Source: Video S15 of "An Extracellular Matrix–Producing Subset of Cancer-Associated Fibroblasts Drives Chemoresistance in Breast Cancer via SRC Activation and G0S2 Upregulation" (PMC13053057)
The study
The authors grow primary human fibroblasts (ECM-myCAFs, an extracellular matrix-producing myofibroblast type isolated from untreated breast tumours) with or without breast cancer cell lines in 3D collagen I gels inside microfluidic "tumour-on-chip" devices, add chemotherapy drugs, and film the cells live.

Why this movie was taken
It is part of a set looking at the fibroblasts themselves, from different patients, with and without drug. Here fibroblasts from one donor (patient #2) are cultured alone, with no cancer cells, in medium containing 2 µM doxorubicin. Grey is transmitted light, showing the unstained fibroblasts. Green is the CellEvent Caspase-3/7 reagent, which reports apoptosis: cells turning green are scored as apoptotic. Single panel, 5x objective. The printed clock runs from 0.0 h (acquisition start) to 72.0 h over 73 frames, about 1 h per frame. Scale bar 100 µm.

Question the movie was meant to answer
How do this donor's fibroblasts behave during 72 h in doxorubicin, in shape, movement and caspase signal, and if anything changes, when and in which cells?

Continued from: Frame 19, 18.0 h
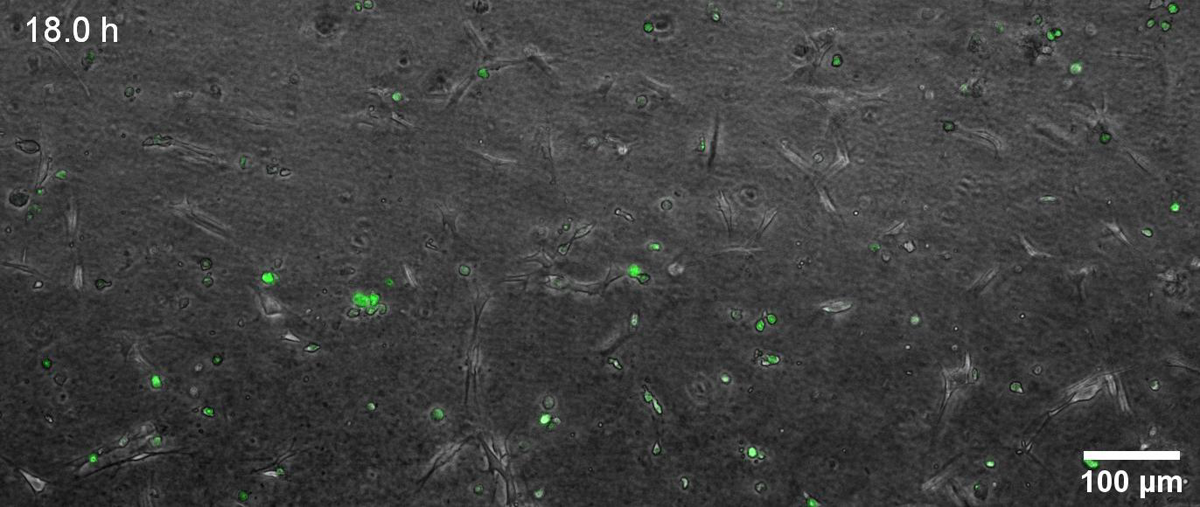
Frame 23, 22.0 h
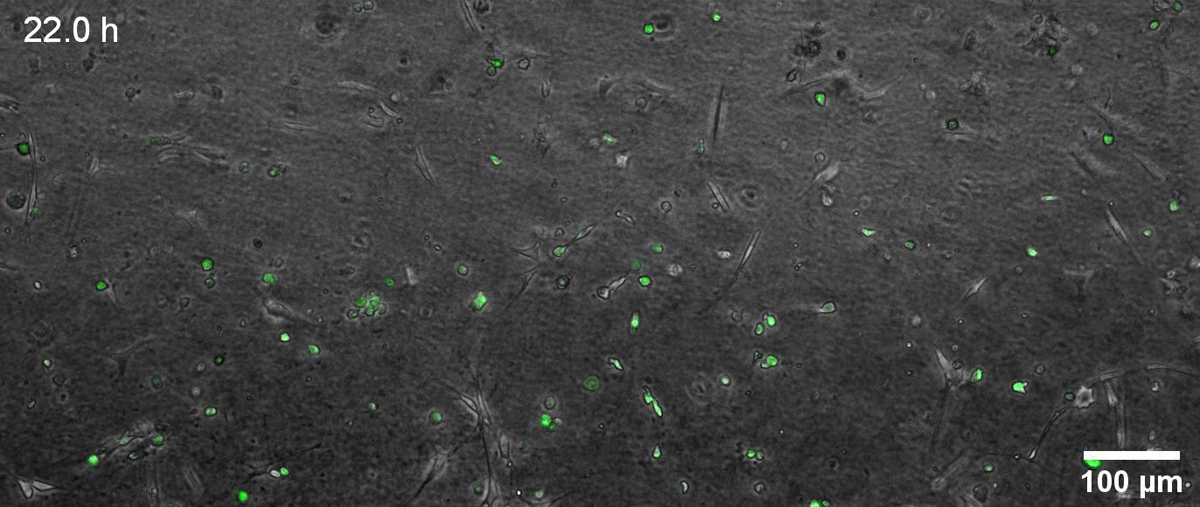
Apoptosis keeps taking fibroblasts singly, sometimes out of an intact strand. In the vertical strand left of centre, the upper cell is still long and thin at 19 h, but by 20 h a rounded body with caspase-3/7 signal sits where its upper end was, and it turns irregular and brighter by 22 h. Its lower neighbours shift down into the cluster below and splay processes, perhaps because losing that anchor released tension. To the right, a dark, extended process is replaced by a contracted, unlabelled cell at 20 h and a positive round body at 21 h, probably the same cell dying.

The respread central strand comes apart by 22 h: its left end, weakly positive since 18 h, is a dark compact body, and the right part has contracted into an unlabelled one, so any rescue was brief. The large lower-right fibroblast bunches its cell body into a compact, angular shape without signal, yet keeps its long lower process anchored, and a small positive body appears against it; its fate is open.

The bright left-hand clump dims in place, consistent with dye leaking from dying cells. Right of centre, a fibroblast rounds up at one end and trails a long thin tail while weak signal appears in its body, so this stretched shape is probably failing tail retraction in a dying cell rather than healthy elongation.

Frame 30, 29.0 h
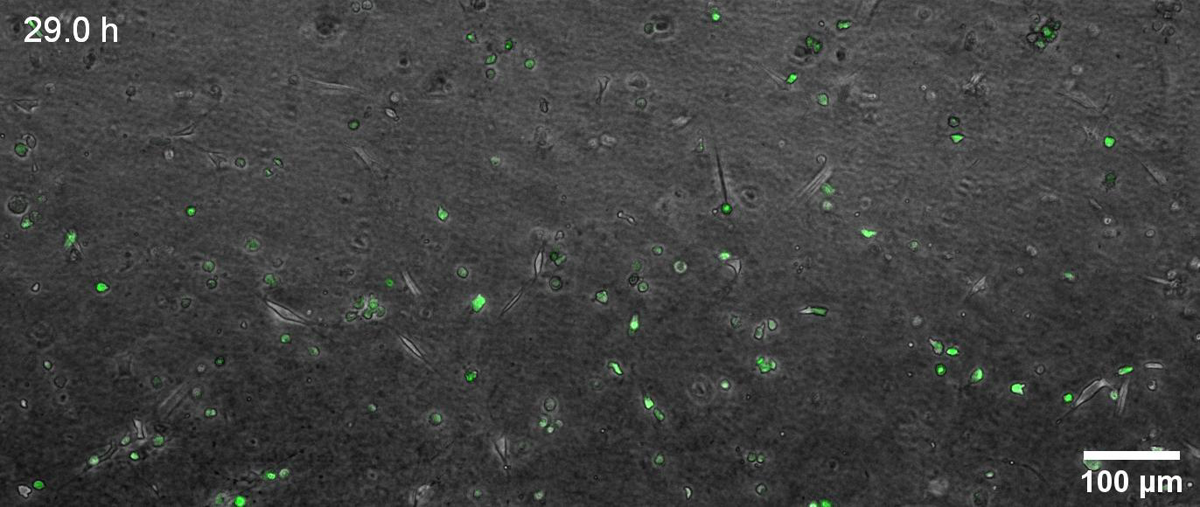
Apoptosis is now dismantling whole groups of fibroblasts, leaving isolated survivors, and rearrangement across the gel has fallen to a few per cent of its early level. In the bundle below centre, a tall cell still spans the matrix at 26 h, has collapsed to a ragged, barely labelled body by 27 h, and is strongly caspase-3/7-positive from 28 h. A stellate cell above goes from spread and unlabelled at 27 h to condensed and positive at 28 h. Loss of grip and reporter signal can thus fall within the same hour, too close for hourly frames to order. In the central network, the compact body left unlabelled at 22 h is positive by 24 h, and its branched neighbour has shrivelled without signal by 28 h.

Death is not yet universal. One spindle leaves the bundle, crawls tens of micrometres by 26 h, then slows but stays unlabelled. The bunched lower-right fibroblast lengthens again by 24 h and stays spindle-shaped to 29 h, although its long lower process shortens, so contraction there was reversible. Lower DNA damage or stronger survival signalling might explain such holdouts.

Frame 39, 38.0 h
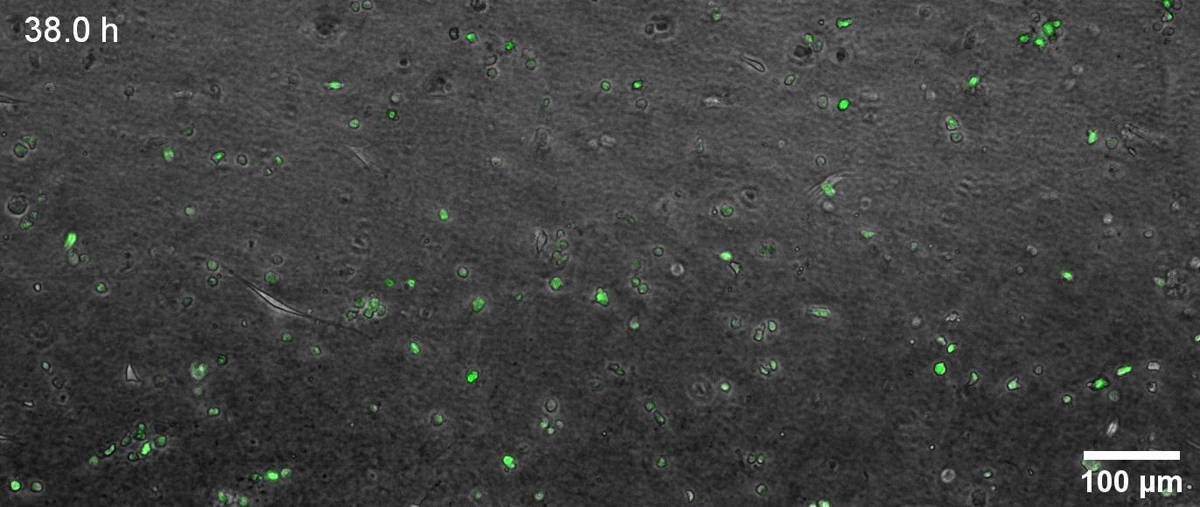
Apoptosis is now reaching the holdouts, so late contact and traction only postponed death. The large lower-right fibroblast pulls in its lower tail by 32 h and is stretched again at 34 h. By 35 h it has collapsed into a dark-edged body with weak caspase-3/7 signal, which strengthens through 38 h. Its earlier contraction was reversible, but the resistance I suggested at 29 h was temporary. The spindle that crossed it draws away and shortens, a short rod-shaped cell on its other side compacts further, and the stellate cell above shrivels, all three unlabelled; their fates remain open.

Below centre, a spread cell at 30 h is replaced by a positive body at 31 h, while a spindle above it shortens over the same hours and becomes positive at 33 h. This abrupt ending fits caspase activation crossing a threshold, perhaps after prolonged DNA damage.

Left of centre, one unlabelled fibroblast lengthens markedly and stays taut beside the fading dead clump, so adhesion and contractility still work in at least this survivor.

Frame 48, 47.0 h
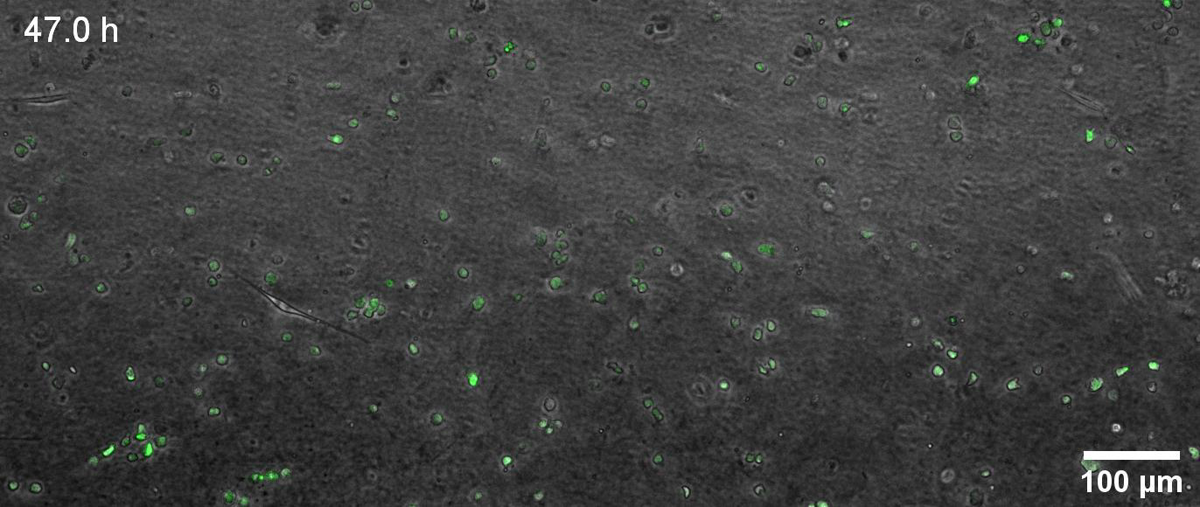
Apoptosis is finishing off most of the remaining fibroblasts. Beside the collapsed lower-right fibroblast, the short rod-shaped cell gains caspase-3/7 signal at about 41 to 42 h and is clearly positive by 43 h. The shrivelled stellate cell is a smaller, weakly positive body by 44 h. Both lost shape hours before signal, so commitment to death can precede detectable cleavage by a long and variable time. The crossing spindle instead rounds into a bright sphere by 43 to 45 h without clear signal, so it has detached but its death route is open. A small triangular cell on the far left and a short spindle at upper right also condense and turn positive by 44 h. A fan-shaped fibroblast right of centre collapses between 46 and 47 h, still unlabelled. Older positives mostly dim in place, so falling total signal does not mean recovery.

A few cells resist. The taut fibroblast left of centre stays extended, and two more crawl in without signal: a slightly blurred one from the right edge at roughly 15 µm/h and a spindle from the upper left edge after about 43 h. Their motility machinery evidently still works after 47 h in doxorubicin, perhaps because they suffered less damage.

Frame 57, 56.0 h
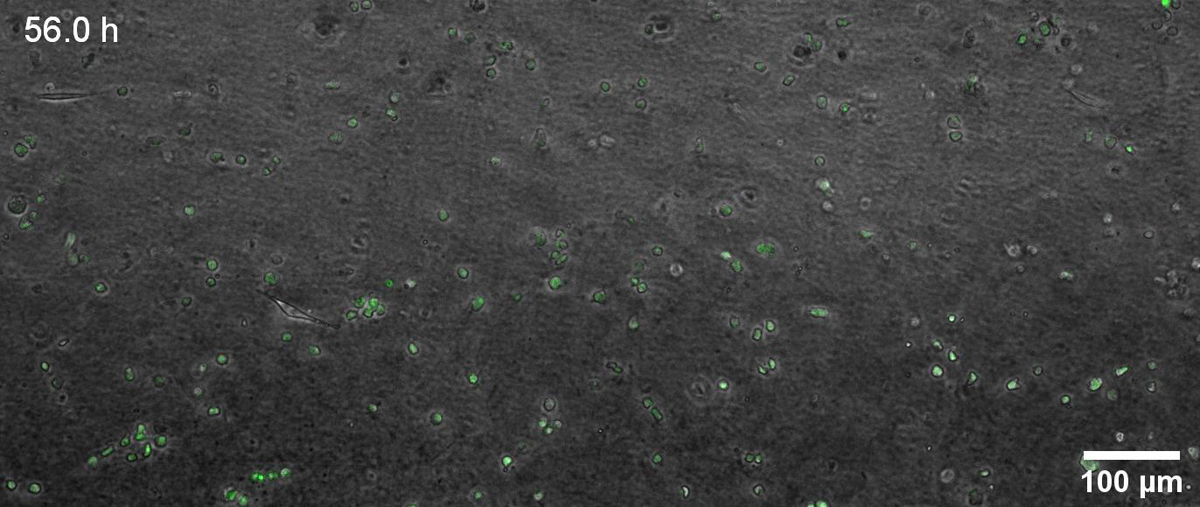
Apoptosis is now claiming the last motile cells. The fibroblast that entered from the right swings from a diagonal to a horizontal posture and crawls roughly 80 µm by 52 h, so its grip and traction still worked. At 53 h it contracts while still advancing, stops beside an older compact body that has lain there since before 47 h, and by 55 to 56 h has shrunk to a single ragged, unlabelled body. Only one body came from this cell, so it neither divided nor visibly broke in two; it has lost its spread shape before any detectable caspase activity. The mild damage I suggested for it at 47 h did not protect it for long.

Right of centre, caspase-3/7 signal appears weakly at 48 h and clearly by 50 h where the fan-shaped fibroblast collapsed, probably confirming that death. Several older bright bodies dim abruptly without moving, as expected if late apoptotic membranes become leaky.

The left-of-centre fibroblast withdraws its long lower process and shortens, but remains spread and unlabelled. The spindle that entered from the upper left crawls inward and lengthens until about 53 h, and a thin spindle persists at upper right, also unlabelled. Retraction has been reversible here before, so the shortened cell's fate is undecided.

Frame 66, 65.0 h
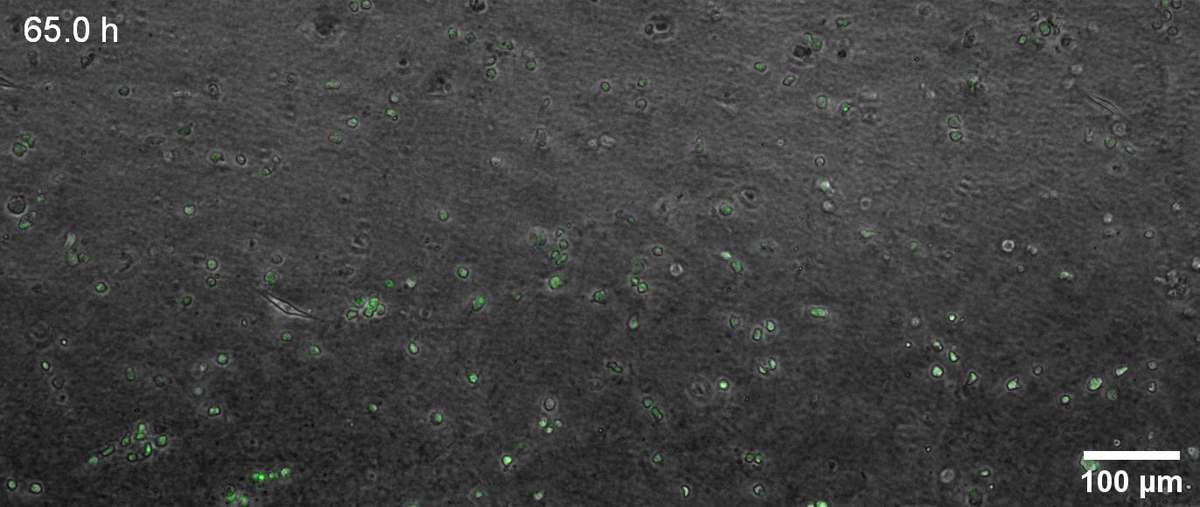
The culture is now mostly dead, and almost no new deaths appear, probably because few live fibroblasts remain. The migrant that collapsed by 56 h is still dying or detached: its ragged remnant swells with blebs at 58 h, then tightens into a smooth sphere by about 59 to 60 h. It shows no clear caspase-3/7 signal for the next five hours and does not spread again, so the death route is open: delayed caspase activation, a caspase-independent route, or too little signal to detect.

Right of centre, a strongly positive body brightens to 60 h, is still bright at 62 h and is nearly dark at 63 h without moving, while its neighbours keep their signal. Loss in one cell alone within an hour fits abrupt membrane failure better than bleaching.

A few cells resist. The upper-left spindle reverses and crawls to the field's edge by about 61 h at roughly 10 µm/h, so adhesion turnover and actomyosin still work. The upper-right spindle persists, and the left-of-centre fibroblast shortens further but stays spread and unlabelled. Whether they are arrested, senescent or merely late to die cannot be told here.

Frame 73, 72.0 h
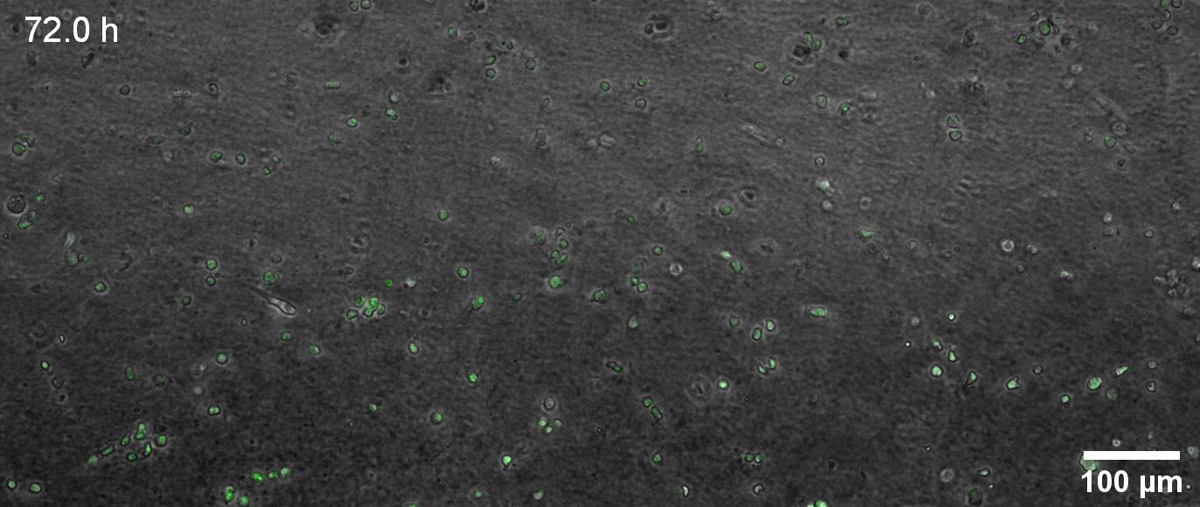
The death programme has largely run its course: the dead fibroblasts keep their positions and caspase-3/7 pattern for seven hours, with no clear new positives, so few candidates for apoptosis remain. The unlabelled sphere on the right, probably the former migrant, stays round and signal-free, leaving its death route unresolved.

A few cells still work. The left-of-centre fibroblast draws its lower end into a thicker, shorter body trailing a fine process, without signal; this may be another reversible contraction or the shape loss that preceded death elsewhere. A thin, unlabelled spindle sharpens into view in the upper right-centre by about 68 h and then moves about 6 µm/h, so it is crawling. The upper-right spindle looks fainter, and the upper-left one leaves view, so its fate is unknown.

Overall, isolated early deaths grew from about 8 h into staggered collapse of most fibroblasts, often with shape loss before signal. Untreated fibroblasts from another donor, filmed the same way, stayed spread and moving for 70 h, so culture in the device need not kill such cells. Without untreated cells from this donor, doxorubicin remains the probable rather than proven cause.

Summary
Myofibroblastic fibroblasts hold collagen through adhesions and pull on it with actomyosin, and executioner caspases can dismantle this machinery. For the first 5 h this donor's cells spread, crawled and remade contacts in doxorubicin, with caspase-3/7 signal in only a few. Deaths then rose to a burst at 9 to 10 h, when about as many sites became positive as in all the hours before, and continued at about five an hour to 37 h. Strands parted and spread cells collapsed one by one or in local groups, often losing shape before signal appeared. By 38 h about nine tenths of all the positive sites ever seen had appeared, and few cells remained extended. Movement fell in parallel: hour-to-hour rearrangement was roughly halved by 10 h and down to a few per cent by 29 h. The last motile cells mostly failed by about 60 h. At 72 h the remains held their positions with dimmer signal, and a few unlabelled spread cells persisted. Accumulating DNA damage that pushes cells over a death threshold at different times probably explains this staggering, but the movie does not show the damage.

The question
The movie answers the descriptive question clearly: in doxorubicin, most of this donor's fibroblasts lose their spread shape, stop moving and become caspase-3/7-positive. Frames at 0 to 5 h show active, extended cells; 8 to 12 h show the rise in apoptosis; 15 to 38 h show widespread collapse; and 47 to 72 h show the last losses and a nearly motionless culture. Deaths occur evenly across the field, without a lasting spatial pattern. A few cells, such as the left-of-centre fibroblast, stay unlabelled to 72 h. Cause is answered only partly. In companion movies, another donor's fibroblasts stay spread and mobile for 70 h untreated, and mostly survive the same drug with a modest slowing. This fits a donor difference in sensitivity, but untreated cells from this donor are needed to separate drug from poor culture health. Some rounded cells, including the former migrant and the spindle that crossed the lower-right fibroblast, never showed clear signal, so their death route is unresolved.

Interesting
First, shape loss often preceded detectable caspase signal, sometimes by hours, though in several cells both fell within one hour. In mouse fibroblasts, doxorubicin-driven actomyosin contraction contributes to detachment (PMC3942480), and caspase-cleaved ROCK1 powers apoptotic contraction (PMC8087448). So failing adhesion might help trigger death here, or caspases may act below detection. Imaging adhesions, tension and a caspase FRET sensor at minute intervals, with and without a caspase inhibitor, would test this.

Second, late spreading or crawling did not predict survival: the lower-right fibroblast bunched up, lengthened again and died at about 35 h; a central cell respread for about an hour before rounding with signal; and the migrant collapsed by 56 h. Yet one fibroblast remained spread at 72 h. I am confident of these cases, but they are few. Tracking cells with p53 and cell-cycle reporters, then staining for γH2AX and senescence markers, could separate delayed death from arrest.

Third, dead bodies stayed in place to 72 h, some still lined up in rows, while their signal dimmed. The matrix probably holds them and neighbours clear few. Some bodies went dark within an hour while their neighbours did not, which favours membrane leakage, though bleaching may add to the slow fading; a dead-cell dye and reduced illumination would distinguish these, and adding macrophages would test clearance.

